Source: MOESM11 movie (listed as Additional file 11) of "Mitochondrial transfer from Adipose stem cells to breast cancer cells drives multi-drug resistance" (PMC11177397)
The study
The authors ask whether mitochondria from human adipose stem cells pass to cultured breast cancer cells, and what receiving them does to metabolism and drug response. In MitoCeption, isolated stem-cell mitochondria are added to the cancer cells.

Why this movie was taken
It probably belongs to the doxorubicin dose-response assay, imaged with a Holomonitor M4 digital holographic microscope. The cells are probably MDA-MB.231 (1 µM doxorubicin), but MCF-7 (2 µM) is possible. Whether this well had MitoCeption, and whether it was in normoxia or chemical hypoxia (cobalt chloride), is not known. Single tilted 3D view, no fluorescent marker; colour shows height in µm, from pale/pink (low, -1.3) through dark blue to cyan and white (high, 13.2). Scale bar 100 µm. The methods give one image per hour for 24 h; no clock is printed, and the file has 26 frames.

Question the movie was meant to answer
How do cell number and the area covered by cells behave over time in this condition?

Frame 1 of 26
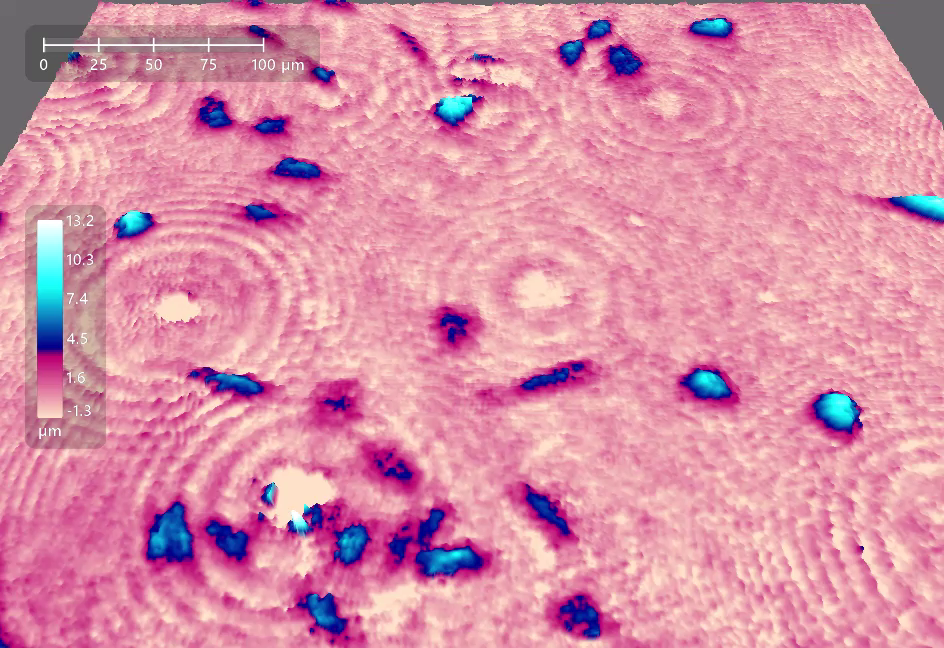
These are human breast cancer cells, probably MDA-MB-231, growing as a sparse layer of mostly separate cells. Each adheres through integrins and spreads by actin polymerisation; rounding up makes it taller and shrinks its footprint. Height is calculated from the light delay through the cell, so it reflects cell contents as well as shape.

The assay probably tests doxorubicin, which enters the nucleus, intercalates into DNA and traps topoisomerase II on broken strands. In other work this causes G2 arrest, often with enlarged, flattened cells, or apoptosis with shrinkage and blebbing. Redox cycling also stresses mitochondria, so donated stem-cell mitochondria could change energy supply or drug export, but whether this well received any is unknown.

At the start, roughly thirty cells are in view, with plenty of free substrate, so crowding should not limit growth. Their adhesion states are mixed: several are well spread, barely 3–5 µm high at the centre; some are elongated, as expected of mesenchymal-like cells; and a few are compact and about 8–10 µm tall. The compact ones could be entering mitosis, still attaching, or losing adhesion. Thin cell margins merge with background noise, so covered area is probably underestimated, and the gap in the lower cluster is failed height reconstruction, not bare substrate.

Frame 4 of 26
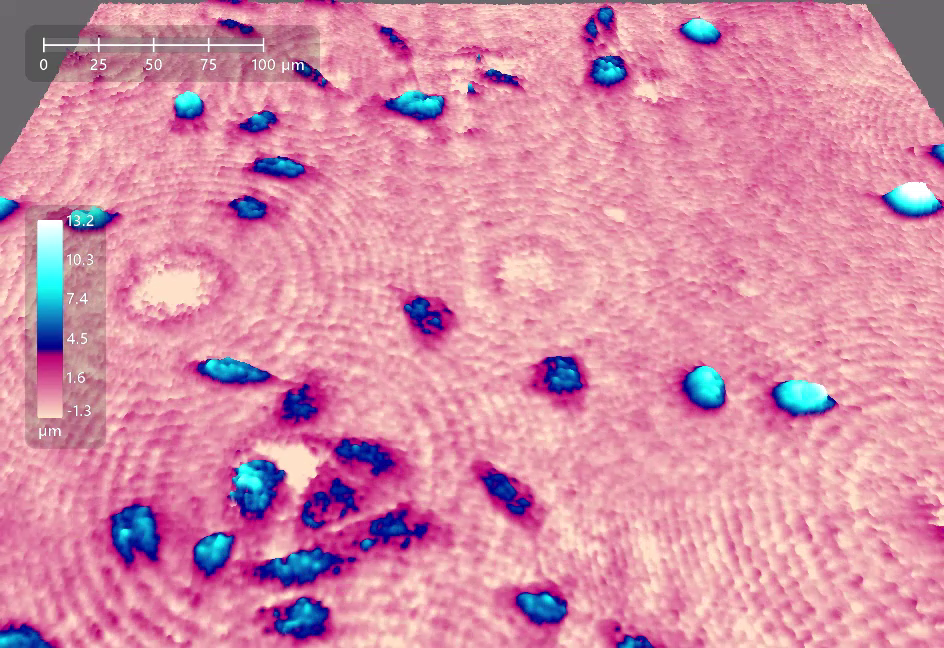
The cells are reshaping their adhesions and cortex rather than changing in number. Over about three hours, if frames are hourly, roughly thirty remain and I can follow no clear division or death. Rounding is reversible: in the lower cluster, one cell pulled into a compact mound about 8 µm tall, then flattened again as one cell, and the elongated central cell shortened, then broadened. This fits actomyosin contraction followed by actin-driven respreading, part of the normal crawling cycle, rather than mitosis or apoptosis.

An elongated cell at the right edge, about 10–11 µm tall at first, has instead rounded to the 13 µm scale limit. It may be entering mitosis or losing adhesion; division or detachment would tell these apart. Most cells shift together with the background, so little of this is migration.

Several isolated cells seem to gain volume together at the latest image, which is more likely a shift in the height baseline than growth. A tall cell is now resolved beside the shrinking gap, supporting failed reconstruction there. No drug effect is evident, as expected this early: doxorubicin killing usually takes many hours.

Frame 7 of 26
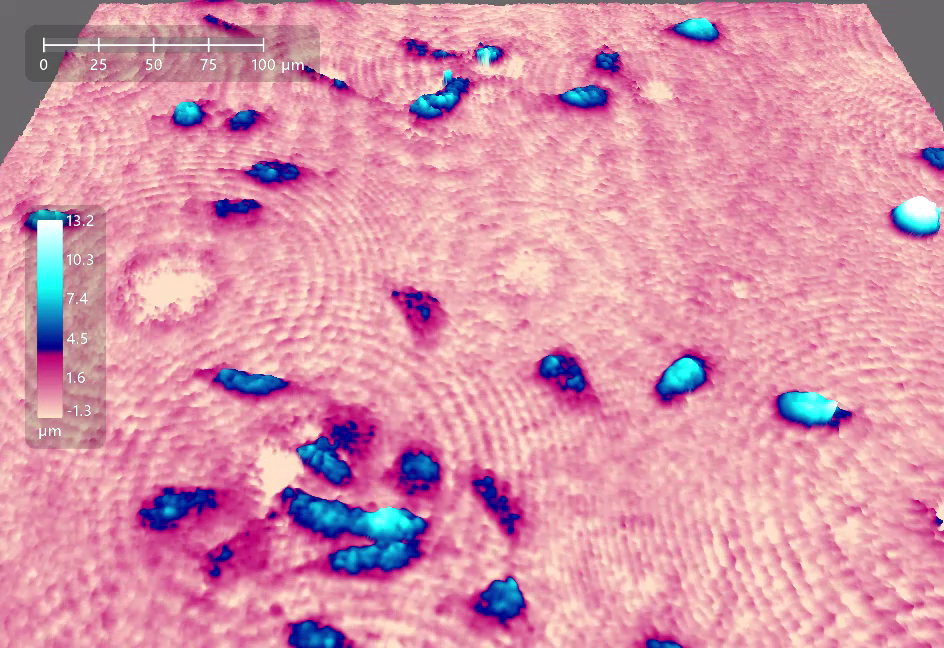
The cells are now crawling and meeting, which rearranges the layer without clearly changing its numbers. In the lower cluster, a flat cell reaches an elongated neighbour and a bulge about 9–10 µm high appears where they meet. A third cell then stretches out from beside the gap to join them. The bulge could be a contracted cell or two overlapping edges, because light delays add. Fusion cannot be judged, and automated counting could merge these cells.

Spreading continues elsewhere: the compact cell at the cluster's lower left flattens progressively into a broad, thin lamella, while the central-right cell flattens and then regathers. Cells moving in different directions indicate real migration, not just shared drift.

The right-edge cell stays at or near the 13 µm scale limit throughout and ends as a smooth, rounded dome, still undivided after about four hours if frames are hourly. Normal mitosis usually takes about an hour, so delayed mitosis or weakened adhesion is more likely, and the smooth dome favours mitotic rounding. I see no clear death, and cells missing at the margins may simply have left view.

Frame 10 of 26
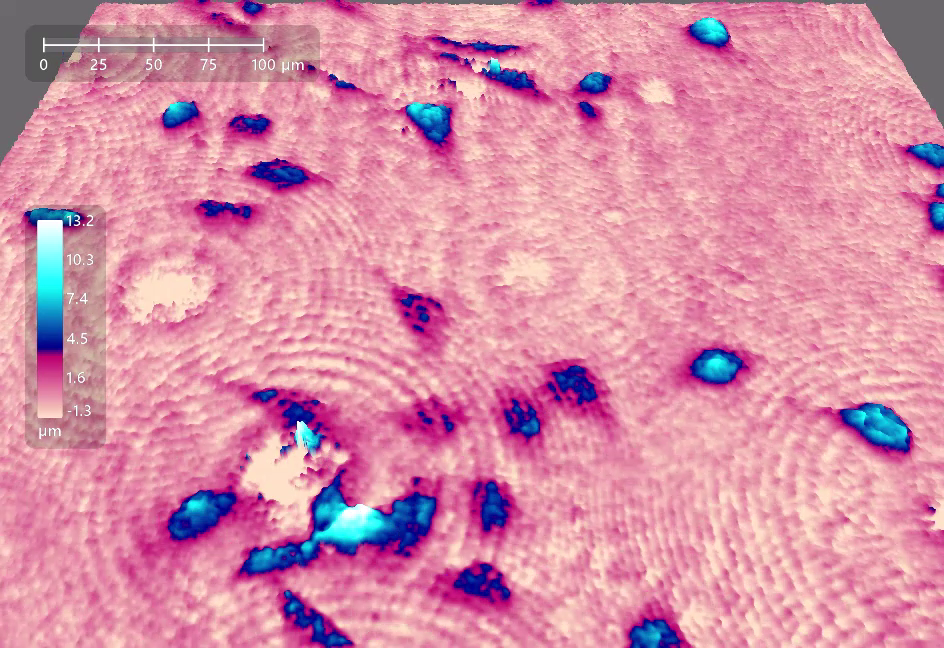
The tall right-edge cell now probably divides. After about four hours as a dome at the 13 µm limit, it drops to about 10 µm and lengthens into a waisted, two-lobed body. By the next image two bodies lie against each other where there had been one, the upper with a drawn-out tail, and both remain side by side at the border. A prolonged mitosis ending in cytokinesis fits this order well. Part of each body is cut off, so a neighbour arriving from outside is still possible.

Elsewhere the cells remain strongly motile. In the lower cluster, the flattened lower-left cell gathers its lamella into a spindle, reaches the central pair through a narrow bridge and stays connected. The joint mass climbs from about 9 µm to the 13 µm limit, probably as cells contract and partly overlap. It still has three arms, so several cells are likelier than one swollen cell, but their borders are lost and counting here becomes unreliable.

Other cells leave the cluster: a compact cell moves steadily toward the central-right cell, thinning as it goes, and a very flat neighbour trails behind. Thin protrusions gripping while actomyosin pulls up the rear would explain this. Nothing clearly looks like apoptosis, and sustained crawling suggests energy supply has not collapsed.

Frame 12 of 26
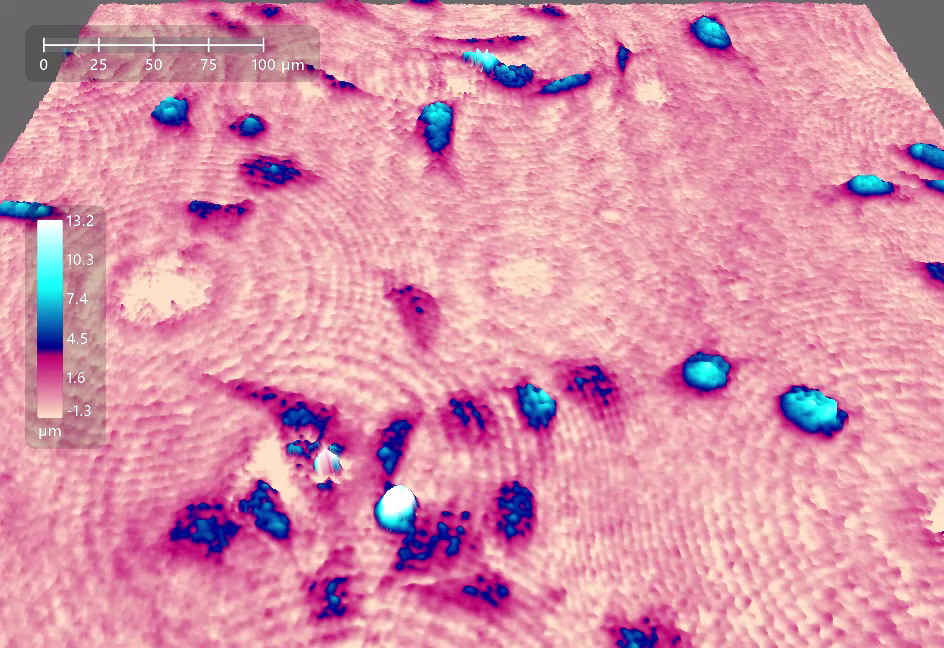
The joined cells in the lower cluster have separated, so contact was temporary and fusion of the whole group is now unlikely. The lower-left spindle lets go first, losing its bridge and crawling back toward the gap. A slim cell also pulls free above, leaving a tall cell beside a flattening one. Contractile pull, or contact inhibition of locomotion, probably breaks these attachments. The extra outlines are therefore probably unmerged cells rather than new ones.

The tall cell then rounds into a smooth dome at or above the 13 µm scale limit. Cortical tension with reduced adhesion would explain this, as in mitotic entry, but detachment or early death could look similar. Two daughters would settle it; none has appeared.

At the right edge, one of the two bodies from the probable division comes fully into view as a compact cell about 9 µm tall and begins to crawl inward. The other stays at the border behind it, with thin strands between them. That is how separating sisters would look, and it favours a real gain of one cell over simple immigration, although the border hides the full history.

Elsewhere the lower-right cell retracts its tail and rounds, a flat cell to its left thickens, and the cluster's left-hand cell spreads thinner. I see no clear death.

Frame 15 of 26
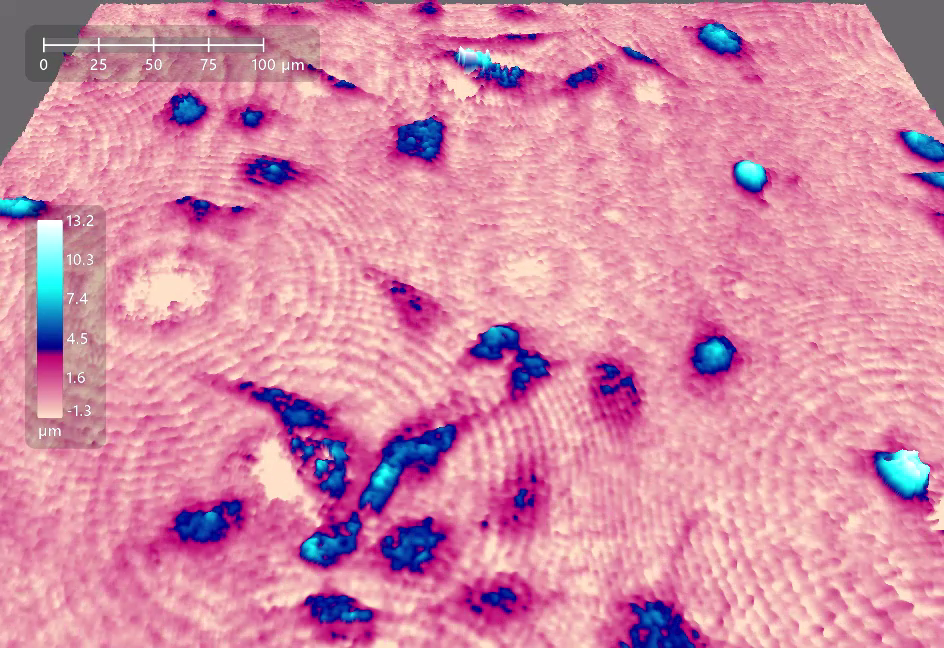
The domed cell in the lower cluster has regained adhesion, so its rounding was reversible and not early death. It drops from the 13 µm limit to about 12 and then 9 µm over two frames, stretches against the slim cell above, and by now the two form one long spindle. A division could slip between hourly images, but I see no extra daughter: the additional body below is most likely the spindle cell from beside the gap, which crawled in as its old position emptied.

Contraction and spreading still alternate elsewhere. The likely daughter cell from the right edge travels steadily inward, then contracts into a small mound about 11 µm tall, trailing a faint tail. The lower-right cell elongates toward the edge, then bunches up above 12 µm, while an upper-central cell flattens. The flat follower catches up with its compact neighbour and thickens against it.

Such persistent actomyosin work implies continuing ATP supply. If doxorubicin is present, it has not visibly stopped motility. Growth arrest remains possible for most cells, since beyond the probable division at the right edge I see none, and no clear death.

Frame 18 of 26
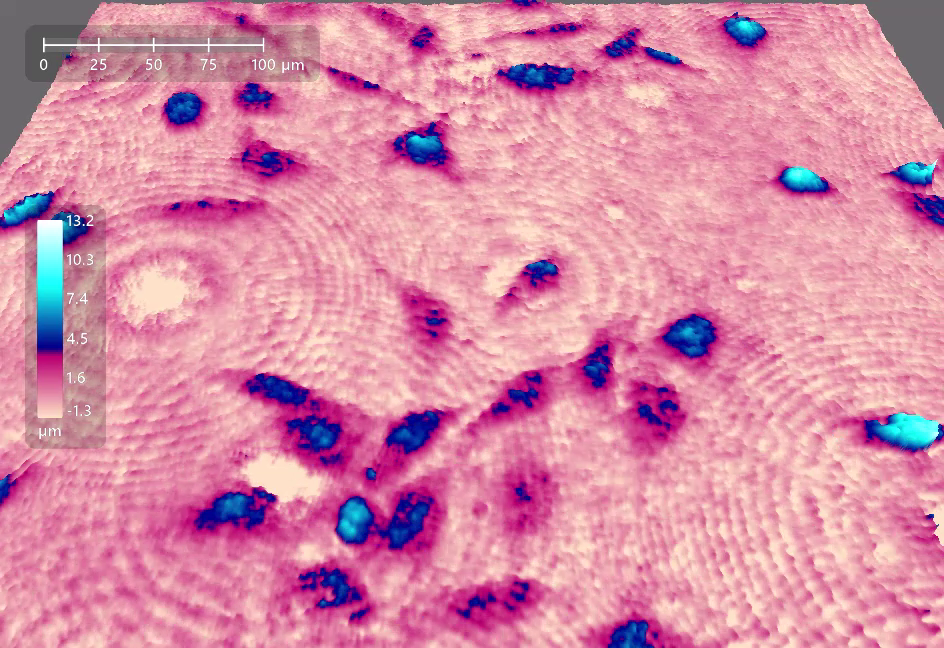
The long spindle in the lower cluster has come apart into two cells lying side by side, so it was again a temporary contact between cells. A division looks similar, but both partners were already separate before they joined. The slimmer one then crawls off, thinning as it goes, and reaches the compact cell ahead through a fine strand. That cell has meanwhile parted from its neighbour, which leaves in another direction trailing a tail. Such separations fit contact inhibition of locomotion.

The likely daughter from the right edge rounds up to the 13 µm limit, then flattens within a frame as one elongated cell. Only about nine hours after its probable birth, a second mitosis would be surprising, so contraction is likelier. The cell beside the gap also peaks above 10 µm, then stays compact, and could be weakening its adhesion.

Meanwhile the cells are getting broader: outlined cell area is now about 9% of the ground, against about 7.5% near frame 5, and isolated cells such as the upper-central one keep widening as they flatten. Untreated MDA-MB-231 usually doubles in roughly 25–40 hours, so many divisions would be expected by now, yet I can point to only one probable case. Spreading without dividing hints at slowed cycling with motility intact, but border traffic and no control leave this unproven.

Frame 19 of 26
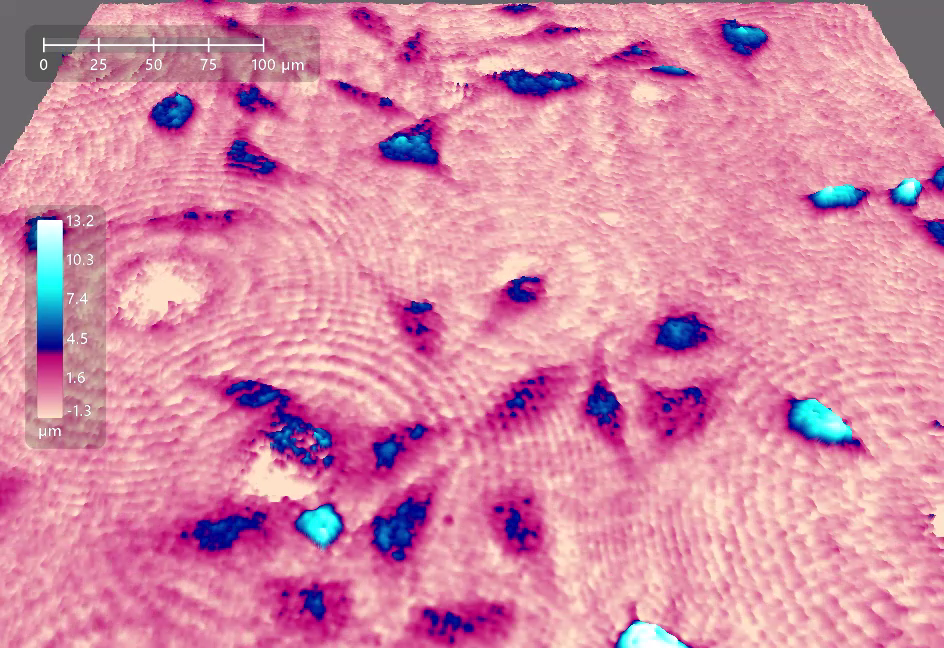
One cell at the lower border suddenly rounds up. It rises from about 6 µm to the 13 µm limit within one frame while thin strands still tie its flanks to the substrate. Such fast rounding on retraction strands fits mitotic entry well, with strong contraction or lost adhesion as alternatives; two daughters would decide.

The other cells are still crawling and breaking contacts. Beside the gap, the compact cell pulls away from its partner and rises to roughly 10 µm, while the partner stays broad. Its angular outline suggests tension on remaining attachments, so it is probably not detaching yet, though mitotic entry or early death remain possible. Nearby, a cell flattens into a wide lamella, and the compact cell farther right becomes a spindle as its strand to the slim cell is lost.

The tall cell at the right border comes fully into view, moving much farther than the shared drift, and is still over 10 µm high with a short tail, as a contracted migrating cell would be. Its return raises the visible count without showing proliferation.

The holes in the cell above the gap are probably failed height reconstruction, not blebbing. I see no cell split in this interval and no clear death.

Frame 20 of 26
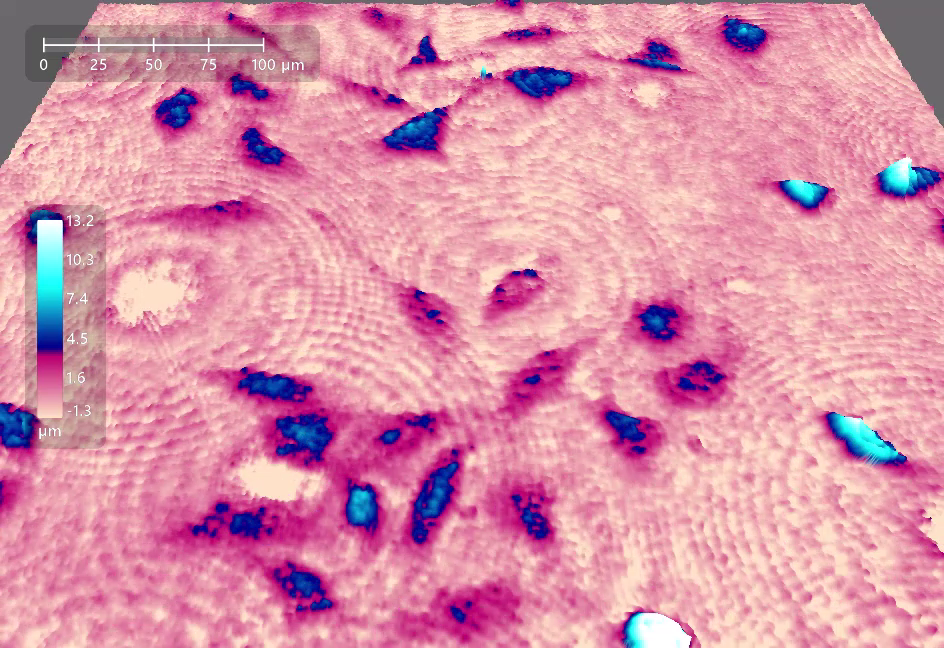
The compact cell beside the gap is regaining adhesion, so this rounding also looks reversible, which weakens mitotic entry or early death as its cause. It drops from roughly 10 µm to about 7, lengthens as one cell and moves away from the gap. Its former partner also narrows from a broad patch into a spindle, as a polarising cell would. The lower-border cell, in contrast, stays rounded at the 13 µm limit as a smooth dome, so its rounding is sustained.

Farther right, the cell with two thin processes pulls them in and spreads a broad lamella on one side, probably by actin-driven protrusion replacing old attachments. The tall right-hand cell stays above 10 µm but stretches into a spindle, so it still grips the substrate.

Near the right border, two bodies now meet under a peak of about 13 µm, where contraction and overlap cannot be separated. Another cell enters at the left edge. The holes above the gap have filled, supporting failed reconstruction. I see no cell split in this interval and no clear death.

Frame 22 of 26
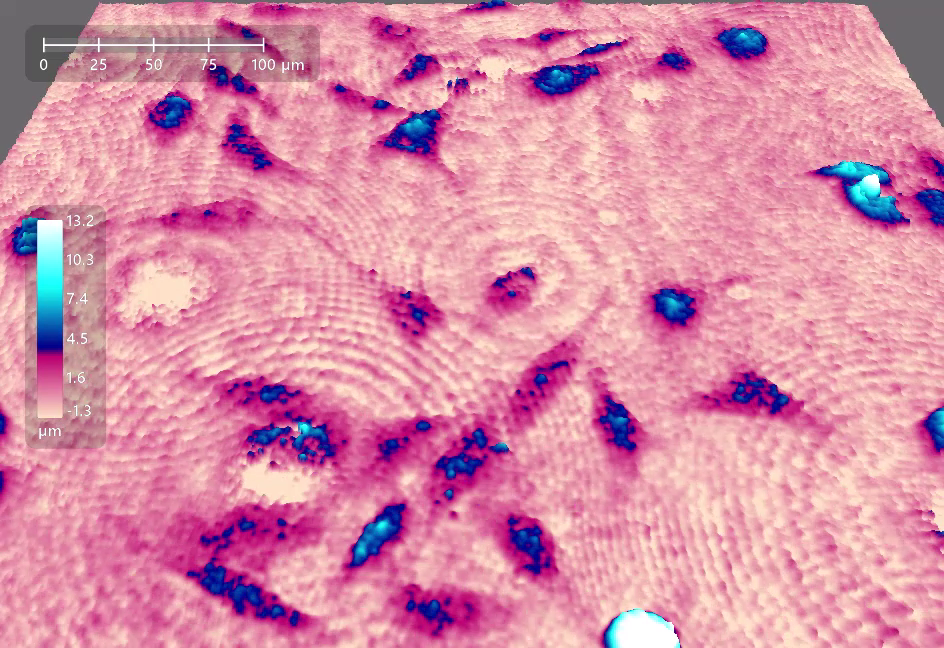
The cells keep crawling and switching between spindle and spread shapes, so front-rear polarity is still being remade. In the lower cluster, the recovering compact cell becomes a clear spindle about 7 µm high and moves downward, while its former partner broadens and moves the opposite way. Below the gap, another cell stretches into a long spindle. Farther right, the cell that had thrown out a one-sided lamella draws back into a spindle, while its flat neighbour moves outward and grows tapered ends.

Near the right border, two tall cells that were separate close in and now meet under a peak of about 13 µm. Because they converge, this is contact and partial overlap, not division. The tall right-hand cell bunches up and is crossing back out of view, so the visible count drops by migration.

The lower-border cell is still a smooth round dome at the scale limit, tall for about three hours if hourly. After its abrupt rounding, delayed mitosis is the leading explanation, with lost adhesion possible; no daughters or blebs are visible. Ragged heights above the gap are probably failed reconstruction again.

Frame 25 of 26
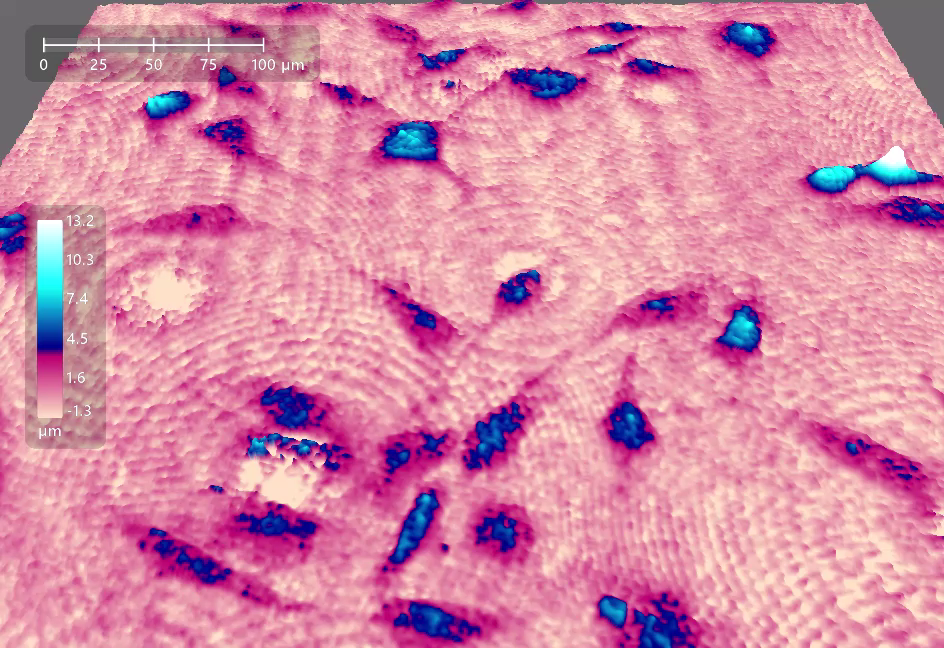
The tall dome at the lower border has respread, so it was not detaching. It collapses from the 13 µm limit to a broad body of roughly 8–10 µm in one frame, with a small knob at its side; by the next, that knob is a small smooth body beside a larger flat one, and both persist. After the pair formed earlier at the right edge, this is the second candidate division, and several hours' rounding would fit delayed mitosis. But the two bodies are very unequal and cut off by the view. Mitotic slippage, in which a cell leaves mitosis without dividing, with a shed fragment, would look much the same, and a second cell entering remains possible.

In the centre, an elongated cell crawls quickly outward, drawing out a long tail toward the cluster that then thins: protrusion outpacing rear release. As it nears the compact cell, that cell moves off and thickens. Another spindle stretches toward the right border.

Near the right border, the joined pair shifts and separates to a narrow bridge beside an incoming flat cell. This again suggests temporary contact, although identities blur. Motility shows no sign of slowing.

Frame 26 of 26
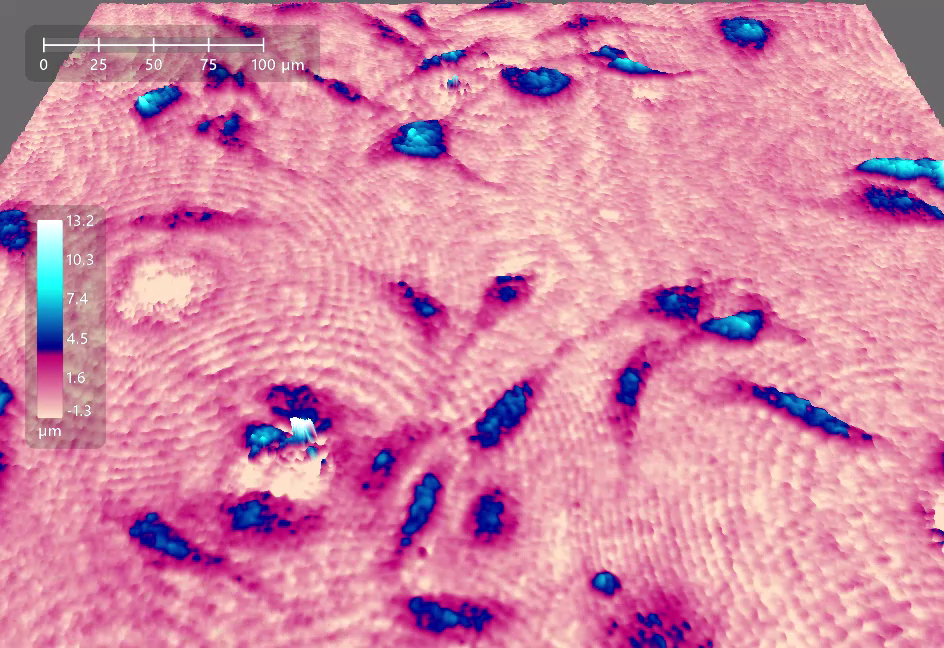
The cells are still making contacts and repolarising at the end, with motility intact. The elongated cell on the centre-right finishes pulling in its rear, thickens and touches the compact cell ahead, which stretches sideways into a teardrop. The cell below narrows into a spindle and crawls toward them. The spindle near the right border shortens and thickens as it moves inward, so it shrinks in footprint without losing material.

At the lower border, the small body moves clear of its flattening neighbour but stays compact, roughly 10 µm across and 6 µm high, much smaller than a cell, with no lamella. This weakens a division reading: daughters usually respread, so a shed fragment, perhaps after failed division, or a very unequal division is at least as likely.

Over about 25 hours, if hourly, separate outlines rise only from about 29 to 35, partly by border entry, with no clear death. Covered area rises more, from about 6% to 10% of the ground, because individual cells have become broader and flatter; an early part of that is probably a baseline shift. Enlarging while rarely dividing fits slowed or arrested cycling, possibly from doxorubicin: in MDA-MB-231, a one-day low dose left most cells in late S–G2 days later (PMC7215480). Continued spreading after plating could also contribute, and without a control neither cause nor any effect of donated mitochondria can be shown.

